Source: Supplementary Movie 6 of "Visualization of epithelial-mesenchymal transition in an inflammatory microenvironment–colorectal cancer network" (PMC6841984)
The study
The authors build a fluorescent reporter meant to report epithelial-mesenchymal transition (EMT) in living human colorectal cancer cells, and test it with cytokines, growth factors, macrophages and mouse tumour models.

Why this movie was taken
It is one of six time-lapse films comparing untreated, TNF-α-treated and IL-1β-treated cells of two lines. This one shows RKO-VRV3 cells, a human colorectal cancer line stably carrying the VRV3 vector, in culture with IL-1β (1 ng/ml in the methods). In VRV3, the promoter of the mesenchymal gene vimentin (VIM) drives red fluorescent protein (RFP), and the VIM 3′-untranslated region is included. Red is RFP, a readout of reporter activity; grey is the transmitted-light view of the cells. Single panel, 512 by 512 pixels, Olympus FV10i confocal microscope. The film covers 48 h in 48 frames; the frame interval is not stated (about 1 h if evenly spaced). No clock or scale bar is visible in the frames checked.

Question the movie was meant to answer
During IL-1β treatment, do reporter signal, cell shape and contacts between cells change over time, and if so how?

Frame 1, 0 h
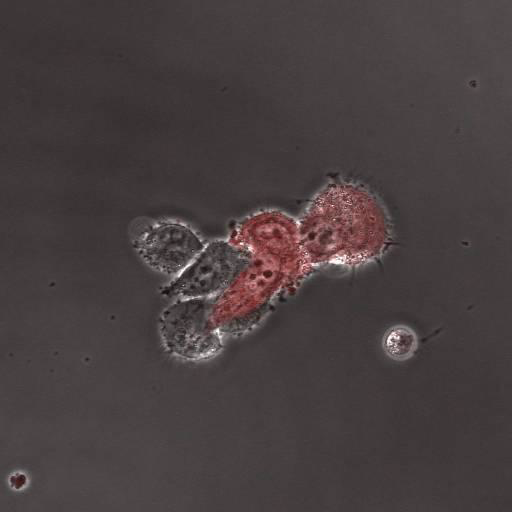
The system is a small colony of RKO colorectal cancer cells whose shape, adhesion and gene expression can shift along the epithelial-mesenchymal axis. IL-1β normally binds its receptor and signals through MyD88 to NF-κB and MAP kinases, which in other carcinoma cells can raise EMT regulators and vimentin, an intermediate filament that supports spreading and migration. Here the VIM promoter drives RFP, so RFP reports reporter output rather than vimentin filaments. It should lag transcription by hours while protein is made and matures, and may persist after the promoter quiets.

At the start the colony is already mixed. About three adjoining cells carry clear RFP, strongest in the central pair and weaker in the large, broad cell at one end, while their neighbours have little or none. This probably reflects baseline promoter activity or uneven vector expression, since a response to newly added cytokine would hardly show yet. RFP fills the cell bodies, including nuclei, where dark nucleoli stand out. The cells remain closely apposed, but their free margins bear fine spikes, probably filopodia or retraction fibres, and a few pale blebs. One central cell is elongated, yet none has scattered from the group. A lone, rounded, refractile cell nearby is probably poorly attached or dying.

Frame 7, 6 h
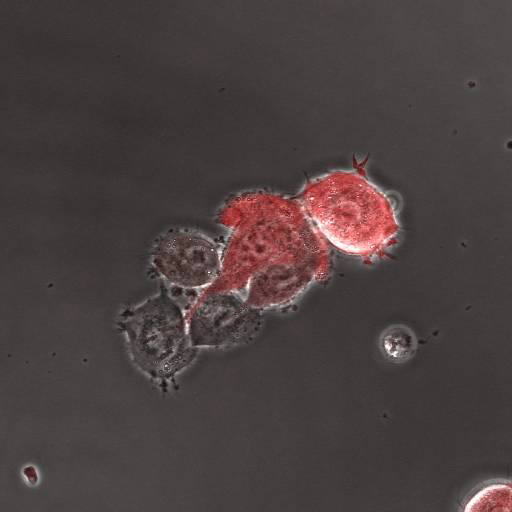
The colony is remodelling and its cells are trading positions, but it does not scatter. The end cell pushes out a thick, RFP-filled protrusion by 2 h, keeps it through 4 h, then pulls it in and becomes compact and bright-rimmed by 6 h, leaving short forked remnants. This is probably actin-driven exploration followed by actomyosin contraction. Its nucleus is still visible, so mitotic rounding is possible but not shown.

RFP in this cell rises modestly at first, then sharply as it contracts. Some new reporter output is plausible, but a thicker cell also packs more RFP into the light path, so the jump cannot be credited to IL-1β alone.

The central RFP-positive cells slide across their neighbours and draw out a tapering tail, while dimmer cells shift around them. One dim neighbour now looks faintly positive, through weak expression or overlap with a bright cell. Contacts are being rearranged rather than lost. Another RFP-positive cell is entering the field. The isolated round cell has not spread, which fits poor attachment or death.

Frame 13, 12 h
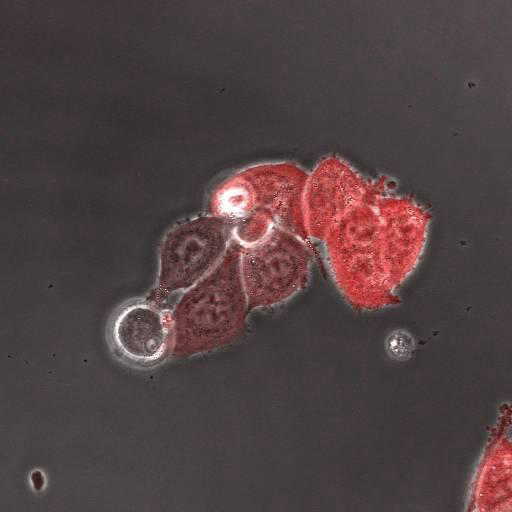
The large RFP-positive end cell has divided, so its contraction at 6 h was mitotic rounding, and much of its RFP jump probably reflected thickness. It becomes two rounded bodies by 7 h and four lobes by 8 h, suggesting a multipolar division. By 9 h two lobes appear to have rejoined, leaving three cell outlines. Failed cytokinesis is plausible, and the central cell appears to hold two nuclei at 12 h, although overlap could mimic this. The progeny respread within hours, inherit strong RFP and press against one another rather than scatter.

The tailed central cell withdraws between 9 and 12 h. Two bright-edged round bodies now lie where it was, perhaps its two daughters, though simple rounding or early death is possible. A dim cell at the far end has also rounded, probably for mitosis.

The flat neighbours, almost RFP-negative at 0 h, have all switched on the reporter to some degree, reaching roughly a fifth to two fifths of the signal in the bright lineage. They stay flat, so thickness explains little and slow RFP accumulation is the better reading. The separate film of untreated RKO-VRV3 cells shows no such rise in its dim cells by this time, which favours an IL-1β effect, although each condition is a single field with unknown display settings.

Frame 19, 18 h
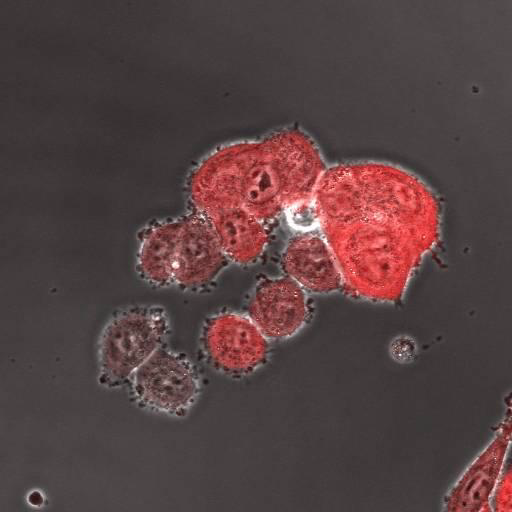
The colony passes through a burst of cell division that, more than migration, opens gaps in it. The far-end dim cell splits by 13 h, confirming mitosis. The upper RFP-positive cell yields two rounded daughters by 14 h. Two faint neighbours then round and divide by 16 h, and the remaining dim cell by 17 h. IL-1β clearly has not halted proliferation, and the near-synchrony may reflect shared ancestry.

Rounding loosens adhesion to neighbours, and the daughters respread as compact, spiky-edged discs, leaving small groups that mostly keep sister contacts. They do not elongate, so this is weak evidence for mesenchymal scattering.

RFP keeps its lineage ranking while the colony as a whole continues to brighten, its median signal rising by nearly half since 12 h. The two neighbours that had just become positive give daughters that are brighter again; their compact shape may add thickness, but the far-end sisters also gain some RFP although they have spread flat, so new reporter is being made. Borders fade within the broad bright group, from overlap or incomplete separation.

Of the two round bodies at 12 h, one apparently respread; the other stays small and refractile through 18 h, so death or a long delay in respreading are both possible.

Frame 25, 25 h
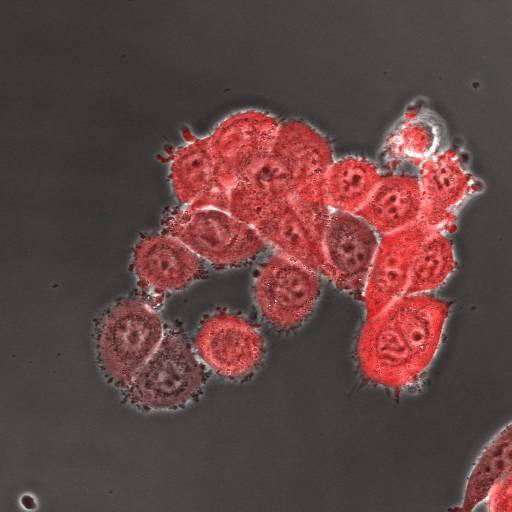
The brightest lineage divides again, turning a fused-looking block into several smaller cells with distinct borders, so faded borders at 18 h mostly reflected overlap or spreading. Its lower cell rounds away by 20 h and forms two refractile bodies at 21 h, which become a large and a small daughter; two more bodies at the inner edge suggest a second division. The progeny respread by 22 h. The larger lower daughter shows two nuclear profiles or one deeply folded nucleus by 25 h, perhaps a legacy of the earlier abnormal mitosis. At the outer corner, one broad cell flat at 23 h is replaced by 25 h by two ragged cells, one refractile and blebbed. The gain of a cell makes division the likeliest reading, with violent surface blebbing as the daughters separate.

The small refractile body left from 12 h disappears between 18 and 20 h, while an extra flat RFP-positive cell appears beside its place, so it probably respread late.

Elsewhere, cells spread and close gaps, rebuilding contacts rather than scattering. RFP rises again: the left-hand pair brightens while flattening, and the far-end sisters, the dimmest cells, also gain signal while flat. Thickness explains this poorly, favouring reporter accumulation. Yet a dim cell wedged among bright ones hardly changes under the same IL-1β, pointing to cell-intrinsic differences in promoter activity or vector expression.

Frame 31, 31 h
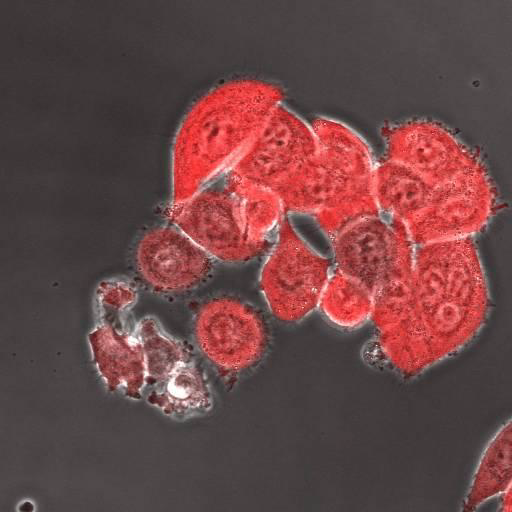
The colony is pulling and re-sealing its contacts rather than dispersing, and by the end it begins dividing again. The refractile, blebbed outer-corner cell is smooth-edged by 26 h, as a respreading daughter would be. It and two neighbours then spread into a tight trio, which presses against the lower bright cells and reconnects with the upper group by 31 h. Below them, the border between the two unequal daughters of the 21 h division vanishes between 25 and 26 h, leaving one large outline with at least two nuclear profiles. The sisters may have rejoined by failed cytokinesis, which elsewhere can turn daughters back into one multinucleated cell hours after they seem separate (PMC4891019), although overlap could hide the border.

In the upper group, cells slide and contract from 28 h, probably through actomyosin tension. Gaps open between them and a broad crescent-shaped cell forms at the edge. An overlying bright cell draws into two refractile ends at 30 h, and two small RFP-bright rounded bodies lie apart by 31 h, perhaps its daughters.

The dim sister pair stays joined and well spread through 30 h, then becomes four ragged, refractile bodies within about an hour. Both sisters dividing together explains the doubling better than apoptosis.

RFP rises a little more overall. The compact cell bordering the central gap brightens while becoming angular, so thickness may contribute; the wedged dim cell lags, again favouring cell-intrinsic differences.

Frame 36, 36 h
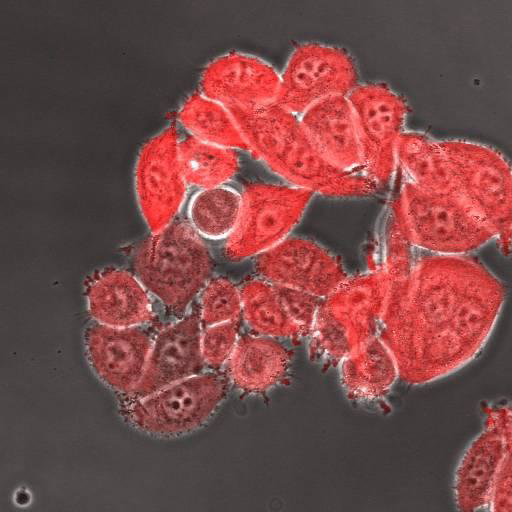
The colony goes through a second wave of division, roughly 17 to 20 h after the first, so the cells are still cycling briskly in IL-1β. The dim pair completes its division: by 32 h it has become four flat, joined cells. The compact cell by the central gap turns refractile at 32 h and gives three small cells by 33 h; the lone round cell forms a three-lobed figure at 35 h and apparently three daughters by 36 h. Tripolar mitosis is plausible in both, echoing the multipolar division at 8 h.

Upper bright cells round, split and respread within an hour or two, replacing the broad crescent with smaller cells. The wedged dim cell probably divides between 34 and 35 h, and another dim cell is rounded at 36 h. The large lower cell stays undivided, with two or three nuclear profiles, as expected if sisters rejoined earlier.

Daughters rebuild contacts around open gaps; a few taper, but none disperses. RFP still tracks lineage, and the colony's typical brightness has almost levelled off after its long climb. Its area keeps growing meanwhile, so continued synthesis must be offsetting dilution by growth and division.

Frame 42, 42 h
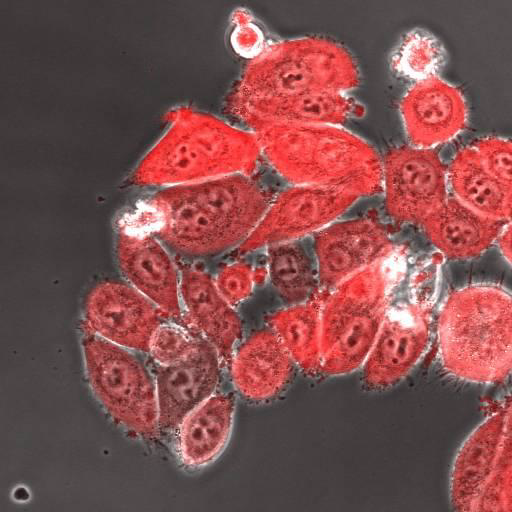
The colony keeps dividing, its late mitoses look abnormal, and one or two cells may be dying. The rounded dim cell divides by 37 h; its apparent daughters have a border through 40 h but share one outline with two nuclei at 41 and 42 h, suggesting late cytokinesis failure or fusion, with overlap less likely. A neighbouring dim cell turns ragged at 38 h and small flat cells take its place by 39 h, so it too divided. The large lower cell with two or three nuclear profiles rounds by 38 h and stays undivided through 42 h, when its nuclei are indistinct. Such a long mitosis would fit excess chromosomes delaying spindle assembly, though that is a guess.

The outer trio rounds and divides around 39 to 40 h, giving several small cells that respread and touch the upper group again by 42 h. A ragged body stays detached beside them, and an upper-edge cell stays blebbed from 38 h before becoming smaller and smoother. Their slow recovery would fit apoptosis, but blebbing has accompanied division throughout this colony and is not proof. The cell that rounds at 41 h beside the large round one is ragged at 42 h, probably dividing; a bright cell at the left edge has also become ragged.

Several bright cells taper but keep contacts. RFP stays on its plateau rather than rising, and one outer daughter looks dimmer than its predecessors, perhaps because it is thinner or less overlapped.

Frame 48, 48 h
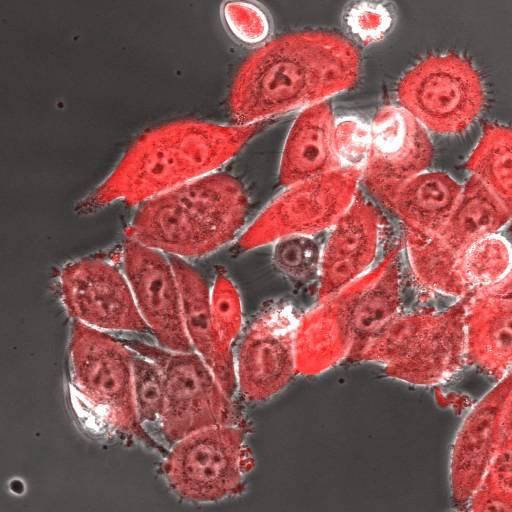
The colony ends the film still dividing and rearranging, with a few cells becoming spindle-shaped but no general scattering. The large cell that rounded by 38 h stays round through 44 h and breaks up around 45 h; flat cells and a refractile round body then occupy its place, favouring a delayed, perhaps unequal division, partly out of view. Beside it, the ragged cell of 42 h has given two flat cells by 44 h, so it was dividing. The pair that lost its border at 41 h remains one outline with two nuclei. An upper bright cell contracts at 47 h and gives way to two paired refractile bodies at 48 h, probably daughters. Its neighbour slides off the upper cell, opening a gap.

The left bright cell elongates with a tapered tail yet stays tethered, and a small bright cell narrows. Untreated RKO cells in the companion film are at least as spindle-shaped, so these shapes alone do not show a response to IL-1β. The ragged body at the left edge apparently becomes teardrop-shaped, trails a long fibre at 44 h and moves down the margin, so it is probably living. The upper-edge body also keeps changing shape and smooths, whereas the ragged body outside the outer cells has not respread in about 8 h and is the best candidate for death.

RFP remains strong in some lineages, clear in the once-negative far-end lineage and faint in the compact dim cell. The untreated film shows no comparable rise, so an IL-1β effect on the reporter is likely, though one field per condition cannot establish it.

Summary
IL-1β normally acts through NF-κB and MAP kinases, and in other colon cancer cells it promotes EMT through Zeb1 (PMC3532073); here, RFP reports the VIM-driven vector in RKO cells that also keep dividing and remodelling their adhesions. At 0 h about seven cells form a tight colony with three clearly RFP-positive. The large end cell contracts by 6 h and divides around 7 to 8 h, apparently into more than two parts. Division waves follow around 13 to 17 h and 31 to 36 h, with the brightest lineage also dividing near 21 h. Each rounding loosens contacts, and daughters respread and rejoin neighbours, so proliferation, aided by cells entering the field, builds a broad, gapped colony about five times its starting area. The nearly RFP-negative neighbours at 0 h are modestly positive by 12 h; typical colony brightness then climbs steadily to about 31 to 36 h and stays on a plateau to 48 h. Persistence through repeated division probably needs continued RFP synthesis. A few cells are spindle-shaped at 48 h, but none clearly scatters.

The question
Reporter signal rises clearly: median cell signal increases roughly fourfold by 12 h and about tenfold by 31 to 36 h, then levels off. Initially dim cells gain most in relative terms, and lineages keep different levels. In the companion film of untreated RKO-VRV3 cells, the colony grows about as much but stays dim, its median falling, and its one bright cell appears to die near 21 h; the TNF-α film rises much as this one does. A cytokine effect on the reporter is therefore likely. Each condition is one field, starting brightness varies, and thickness, overlap and unknown display settings limit measurement. Shape changes are mostly mitotic rounding and respreading. Tapered cells appear late, but untreated cells are at least as spindle-shaped, so the movies give no sign that IL-1β elongates these cells. Contacts repeatedly break and reform, as at 25, 31 and 36 h, without lasting dispersal. The reporter responds without a visible shape or scattering response, so this is reporter activation rather than demonstrated EMT.

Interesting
First, some divisions look multipolar (8 h, 33 h, 36 h), and sisters seem to rejoin: two daughters lose their border at 26 h, and the resulting large cell, with two or three nuclear profiles, stays round from about 38 to 45 h. Another pair becomes one two-nucleus outline at 41 h. Elsewhere, failed cytokinesis yields multinucleated cells that later divide abnormally (PMC4891019). No clear multipolar division was seen in the untreated film, but one field cannot link it to IL-1β. I am moderately sure of the abnormal divisions, less of the cause. Label chromatin, membrane and centrosomes, and compare more untreated fields and lower light doses.

Second, RFP level appears partly heritable: bright cells give bright daughters, while a dim cell among bright neighbours stays relatively dim from 18 to 31 h. Yet the dimmest lineage climbs steadily through two divisions, so dim cells can respond. Vector copy number or silencing, or a stable promoter state, could set the level. Confidence is moderate. Track lineages with a constitutive reporter, then measure vector copies and endogenous vimentin.

Third, ragged, blebbed, refractile cells are mostly dividing rather than dying here: at the outer corner at 25 h, in the dim pair at 31 h and beside the central gap at 32 h, cell number rises and smooth flat cells follow within an hour or so. Blebbing during separation and respreading is the likely reason. I am fairly sure for these cases. Image chromatin with a caspase reporter to tell division from death.

